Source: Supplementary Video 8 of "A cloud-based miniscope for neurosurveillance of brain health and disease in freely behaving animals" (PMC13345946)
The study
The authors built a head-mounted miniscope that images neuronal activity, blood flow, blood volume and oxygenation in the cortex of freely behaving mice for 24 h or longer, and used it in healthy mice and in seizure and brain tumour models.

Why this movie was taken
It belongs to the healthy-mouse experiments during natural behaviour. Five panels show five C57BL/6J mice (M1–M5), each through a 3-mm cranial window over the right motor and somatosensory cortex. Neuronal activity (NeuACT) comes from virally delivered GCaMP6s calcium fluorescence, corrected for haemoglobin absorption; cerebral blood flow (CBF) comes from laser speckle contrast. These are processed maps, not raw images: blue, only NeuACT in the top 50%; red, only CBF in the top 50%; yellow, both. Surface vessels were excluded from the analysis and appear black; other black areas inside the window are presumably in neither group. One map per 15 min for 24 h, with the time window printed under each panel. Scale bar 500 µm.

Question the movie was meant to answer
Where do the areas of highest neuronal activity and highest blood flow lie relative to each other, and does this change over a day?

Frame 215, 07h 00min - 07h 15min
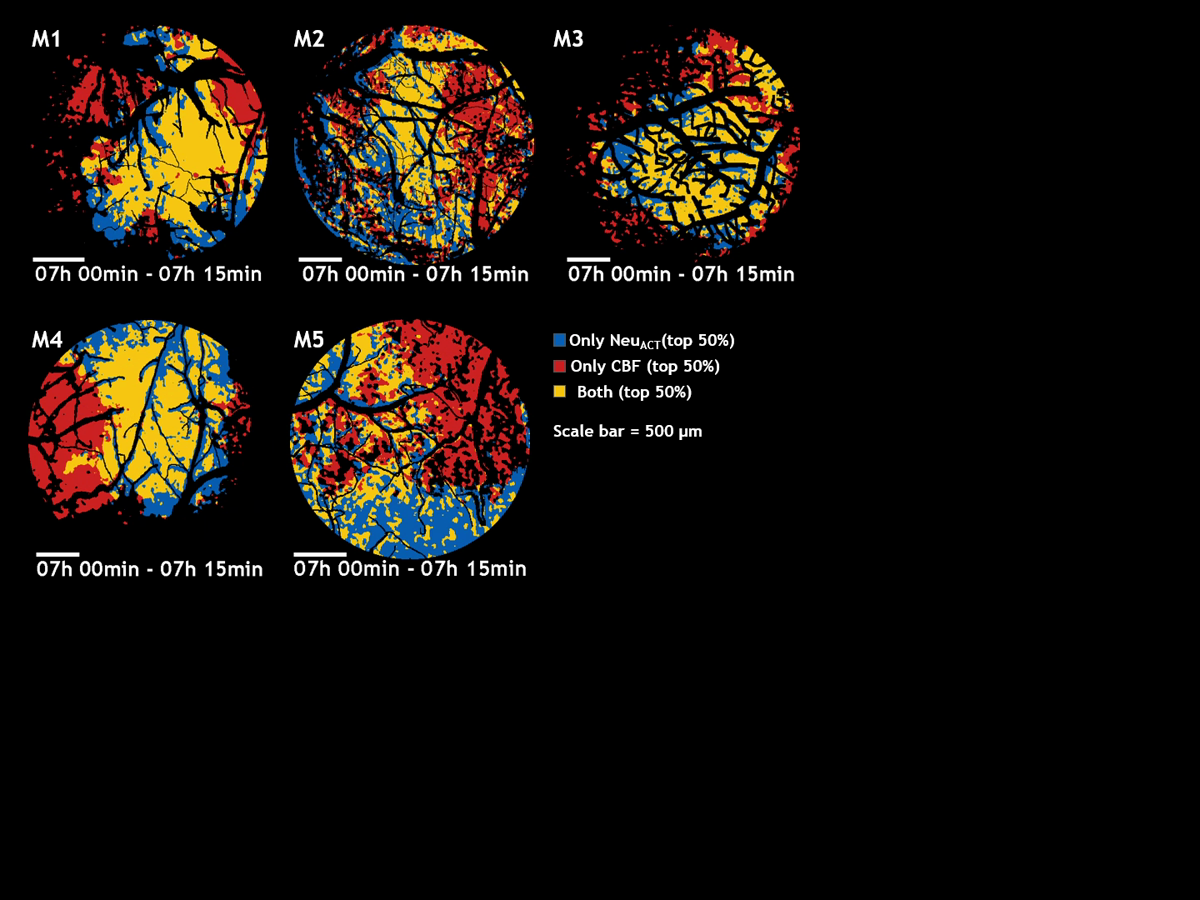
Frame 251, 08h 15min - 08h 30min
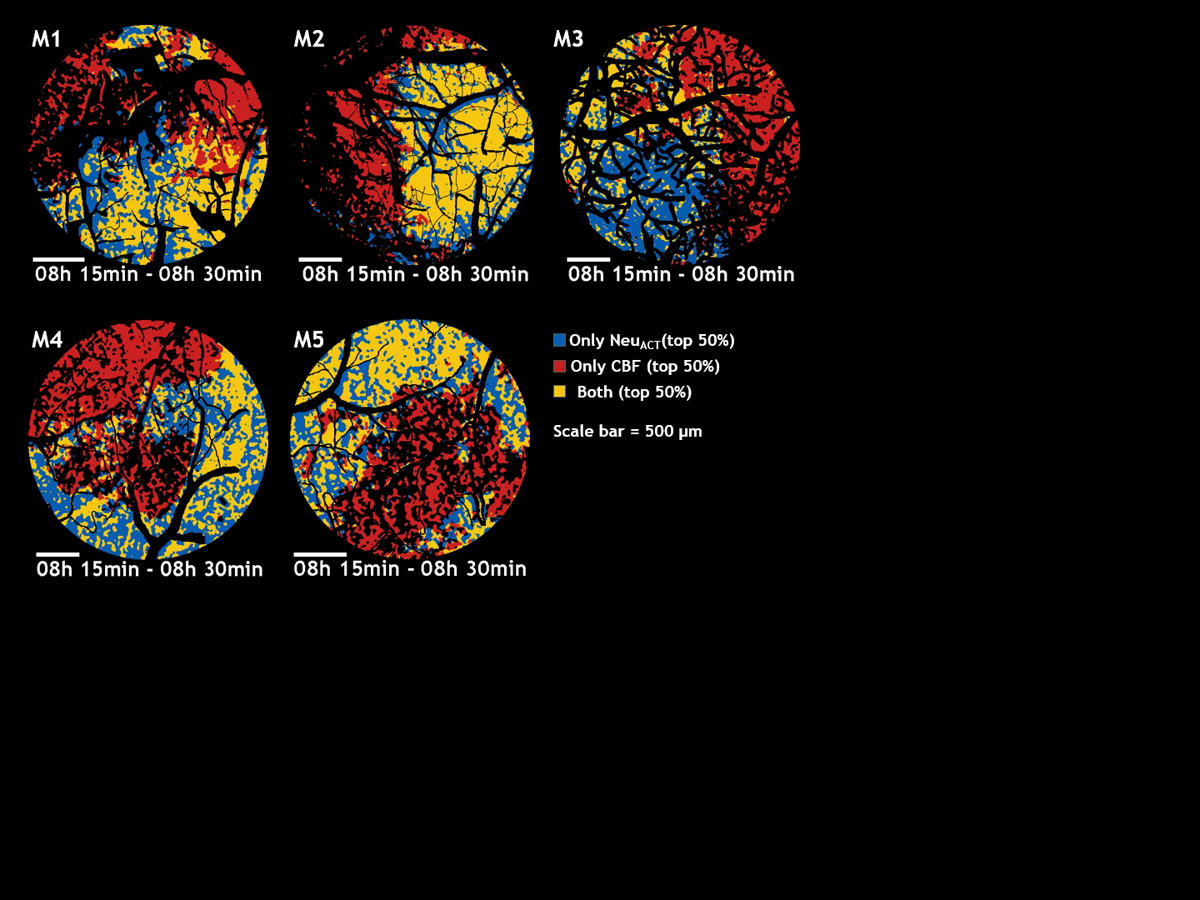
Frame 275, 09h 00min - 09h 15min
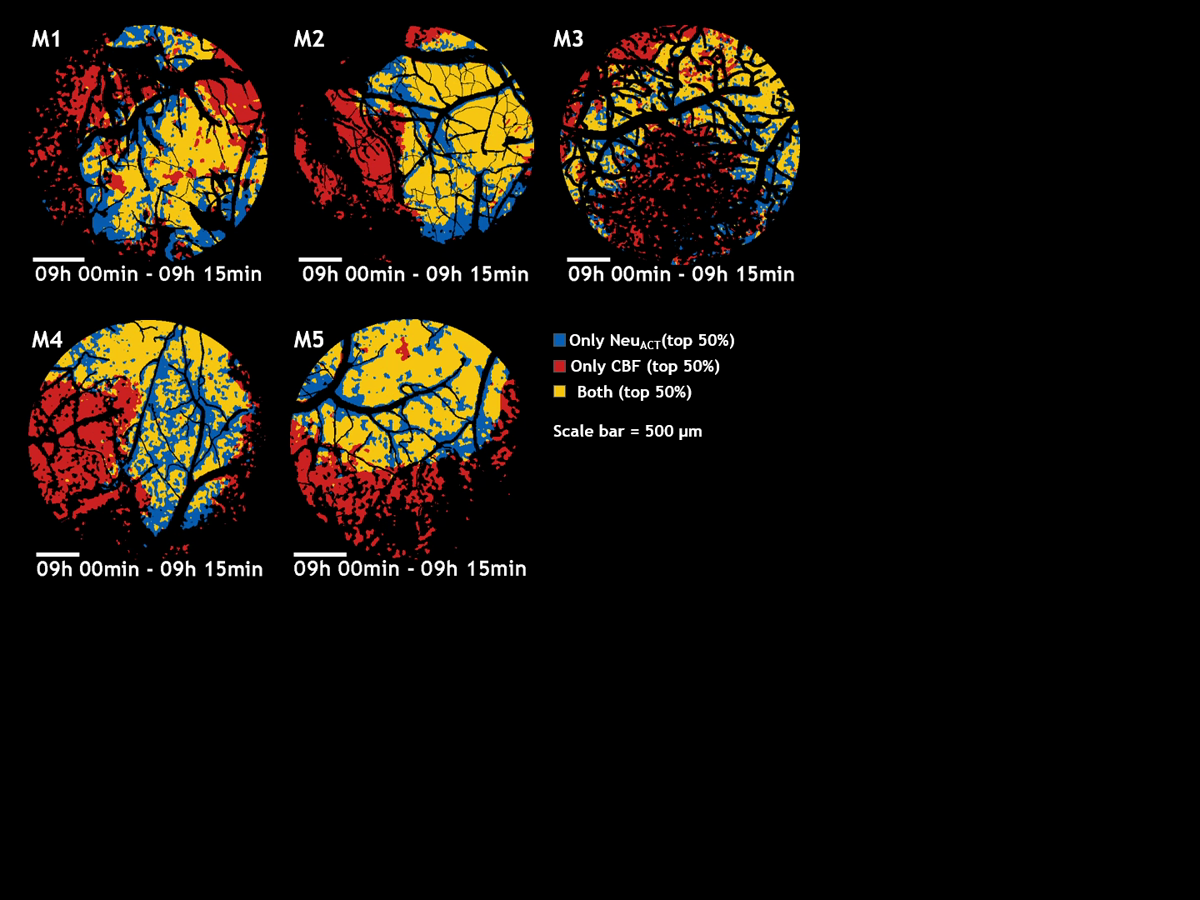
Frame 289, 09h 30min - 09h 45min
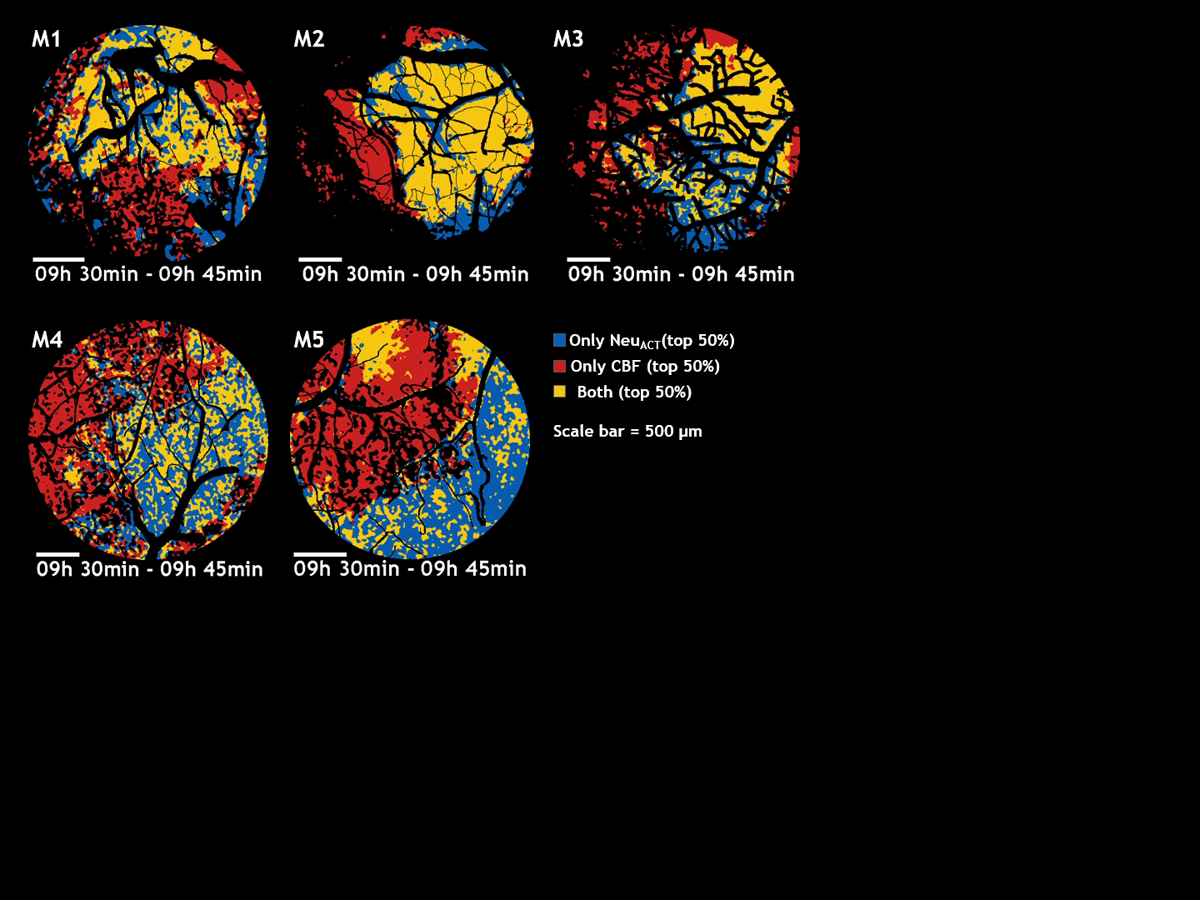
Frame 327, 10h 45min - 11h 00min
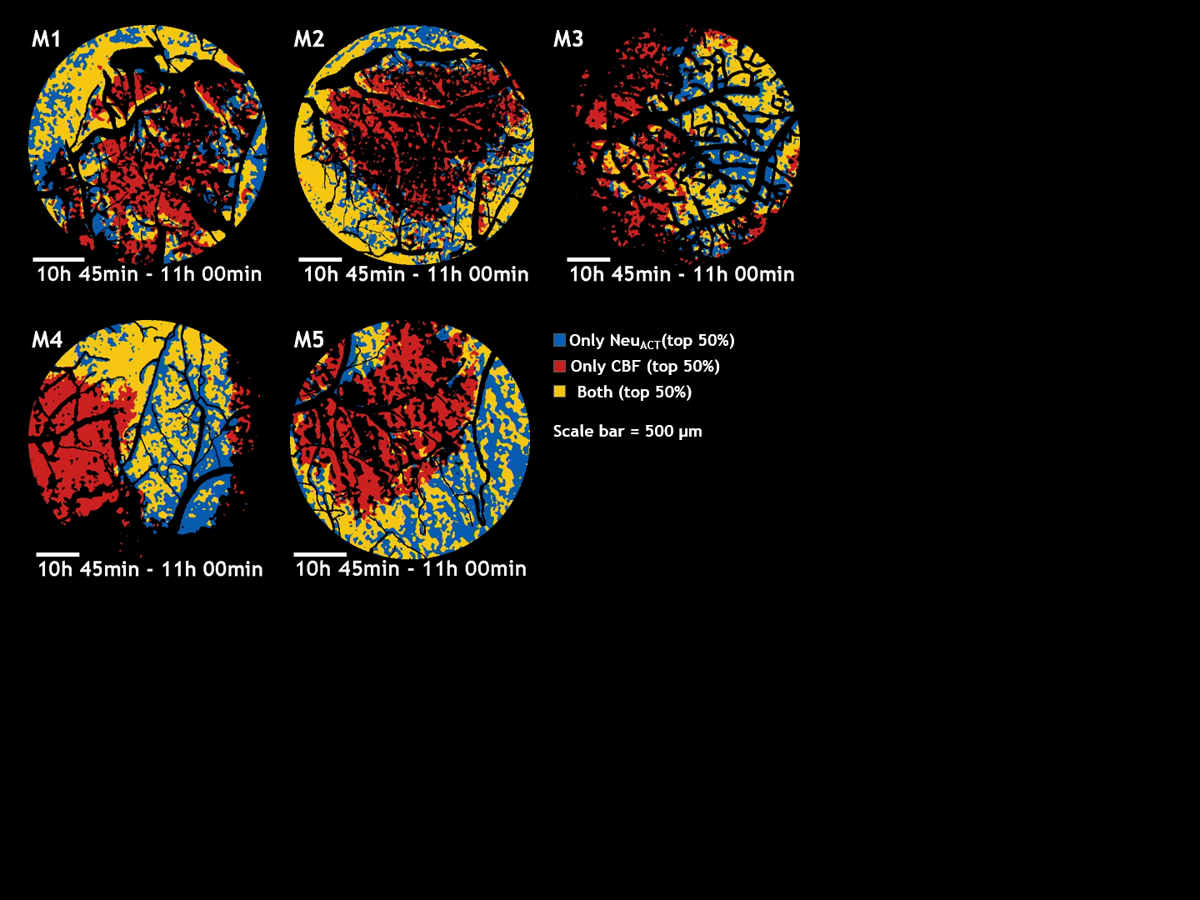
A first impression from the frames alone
A flow-only middle surrounded by active tissue is rare in the first 7-8 h, then recurs in all five mice. In the sampled maps up to about 07h, the most active tissue usually includes the middle of each window, or is finely mixed. Inverted layouts, with a flow-only middle and activity around it or opposite, become clear from about 08h15 in M4 and M5, 09h00 in M3 and 10h45 in M1 and M2. They then recur for much of the session. M4 at 03h00 and M5 at 07h00 are weaker early cases. The summary says there is no shared daily trend; that held for overlap, but which layouts are available may change with session time. The mice could be entering a different sleep, arousal or light phase. A technical drift, such as bleaching, a shifting fluorescence baseline or mount settling, is equally possible.

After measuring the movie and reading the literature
Late-session activity maps flip; drift likely, cause unproven
Brain maps in which the middle of the window ranks less active than its rim are rare in the first 7 hours (5 of 140 maps) and then recur in all five mice; in the one mouse whose behaviour is shown they come mainly when it rests late in the session, probably because a slow, uneven loss of fluorescence is read against a whole-day resting baseline.

What cannot be tested comes first. Behaviour and raw fluorescence are available only for M2, so the cause is untested in M1, M3, M4 and M5, and no calcium-insensitive control exists.

The observation stands. A middle less active than its rim occurs in 5 of 140 maps in the first seven hours and 101 of 480 overall; about 29 would be expected early by chance timing (p=0.004-0.005). It holds at three thresholds and without fixing the cut (p=0.004-0.006). All five mice invert later. It is not a clean onset: M3 and M5 have early cases, and M1, M4 and M5 have none after 20 h.

M2 shows what the flips follow. Inverted maps are 1/19 in early rest, 23/27 in late rest, 0/23 in early activity and 4/27 in late activity. Rest and lateness together predict inversion.

The Methods suggest an ordinary route. Each pixel is z-scored against its own resting mean over 24 h. If fluorescence slowly falls, early rest lies above zero and late rest below. Where the fall is largest, ranks reverse; activity lifts the same region and restores the layout. In Video 6 resting fluorescence falls 5.3% per day in the centre and 3.5% in the surround while 530-nm light barely changes. The dashboard shows resting centre contrast going from positive to negative.

Recomputing from Video 6 gives the timing (1 early, 14 late; r=0.69) but only half the movie's 27 late inversions. Removing the mean trend changes little (0/14); removing each pixel's resting trend reduces it (2/6), although that fit flattens rest by construction. The independent version, a trend from active frames, over-corrects (6/6, r=0.07). So the loss differs between states, and simple bleaching is not demonstrated. The day-2 session is weak and confounded by seizures.

The main rival is light phase. Inversion becomes common near the printed dark onset and three mice revert late. In M2 it does not: 8/9 resting maps stay inverted at 20-24 h, although the M2 surround partly recovers.

The paper plots the maps without discussing this in the text read. Its photobleaching check covers ten minutes and the first two hours of two days, not one whole day; early resting medians above zero in M1-M4 fit a decline (inference). The nearest opened paper, PMC13657667, treats hours-long drift in photometry, without spatial rank maps.

I conclude: observation confirmed; drift read through the baseline and ranking is the likeliest explanation (65%), shown in part in one mouse. Late maps of this kind should be detrended before being read as neurovascular mismatch (inference).

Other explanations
1. Light phase or circadian change of resting activity: about 15% alone, possibly a contributor. For: in the Fig. 1n animal the black (dark) labels run about 8-19 h, inversion becomes common then, and 3 of 5 mice show 0/16 after 20 h. Against, M2 only: MM inverted 0/17 at 0-8 h, 16/20 at 8-20 h, 8/9 at 20-24 h. Centre signal in MM fits time better than light (R2 0.54 v 0.12) and does not recover (0.963 to 0.961); but the surround fits light slightly better than time (0.24 v 0.21) and partly recovers (0.969 to 0.981), so part of the centre-surround change could be light-linked.
2. Real slow fall of resting calcium activity (habituation, sleep): about 12%. For: active centre contrast falls too, 51 to 10 grey levels, more than rest, and the active-frame trend differs from the resting one, which simple bleaching does not predict. Against: nothing decisive.
3. Focus, mount or blue-light drift: included in the technical 45%. For: paired bright/dark vessel edges in start/end ratio images show a small shift; CBF maps also lose similarity to their start in 5/5 mice. Against: 530-nm level in the centre is nearly stable.
4. Behavioural state alone: about 3%. M2 rest before 8 h is inverted 0/17.
5. Haemoglobin correction: unlikely; leaving it out gives 0 early / 18 late.
6. Repeated or spliced maps: rejected.
Remainder: unknown.

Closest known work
PMC13345946 (source, opened): same maps and low overlap; does not, in the text read, describe early absence or late rest-linked inversion.
PMC13657667 (opened, passages; nearest on mechanism): hours-long photometry mixes signal with drift and bleaching, and a bounded exponential is fitted to low-percentile baselines. Same problem; per-ROI traces, no spatial rank maps and no state-linked inversion.
PMC7758068 (opened, passages): arousal state strongly changes cortical haemodynamics, and exponential reflectance drift is corrected. Head-fixed, no GCaMP rank maps.
Abstract only: PMC11957252 (photobleaching and motion artefacts in photometry), PMC7047771.
Left as new: only the particular way uneven drift, a pooled resting baseline and top-50% ranking can make maps flip with rest late in a session, shown in one mouse.

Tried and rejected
First-3-h-map correlation as main test: biased by its reference and not significant per mouse. First detrending run crashed on empty pixels, rerun. Quadratic detrending: 2 early / 8 late. Active-frame detrending: 6 / 6, r=0.07, against a single shared trend. Mean-trend-only removal: 0 / 14, so a uniform loss is not enough. Light as sole cause in M2: not supported. CBF drift noted, not explained. Day-2 replication: weak and seizure-confounded. Searches for session-dependent inversion of cortical activity maps found no match; few papers were opened.

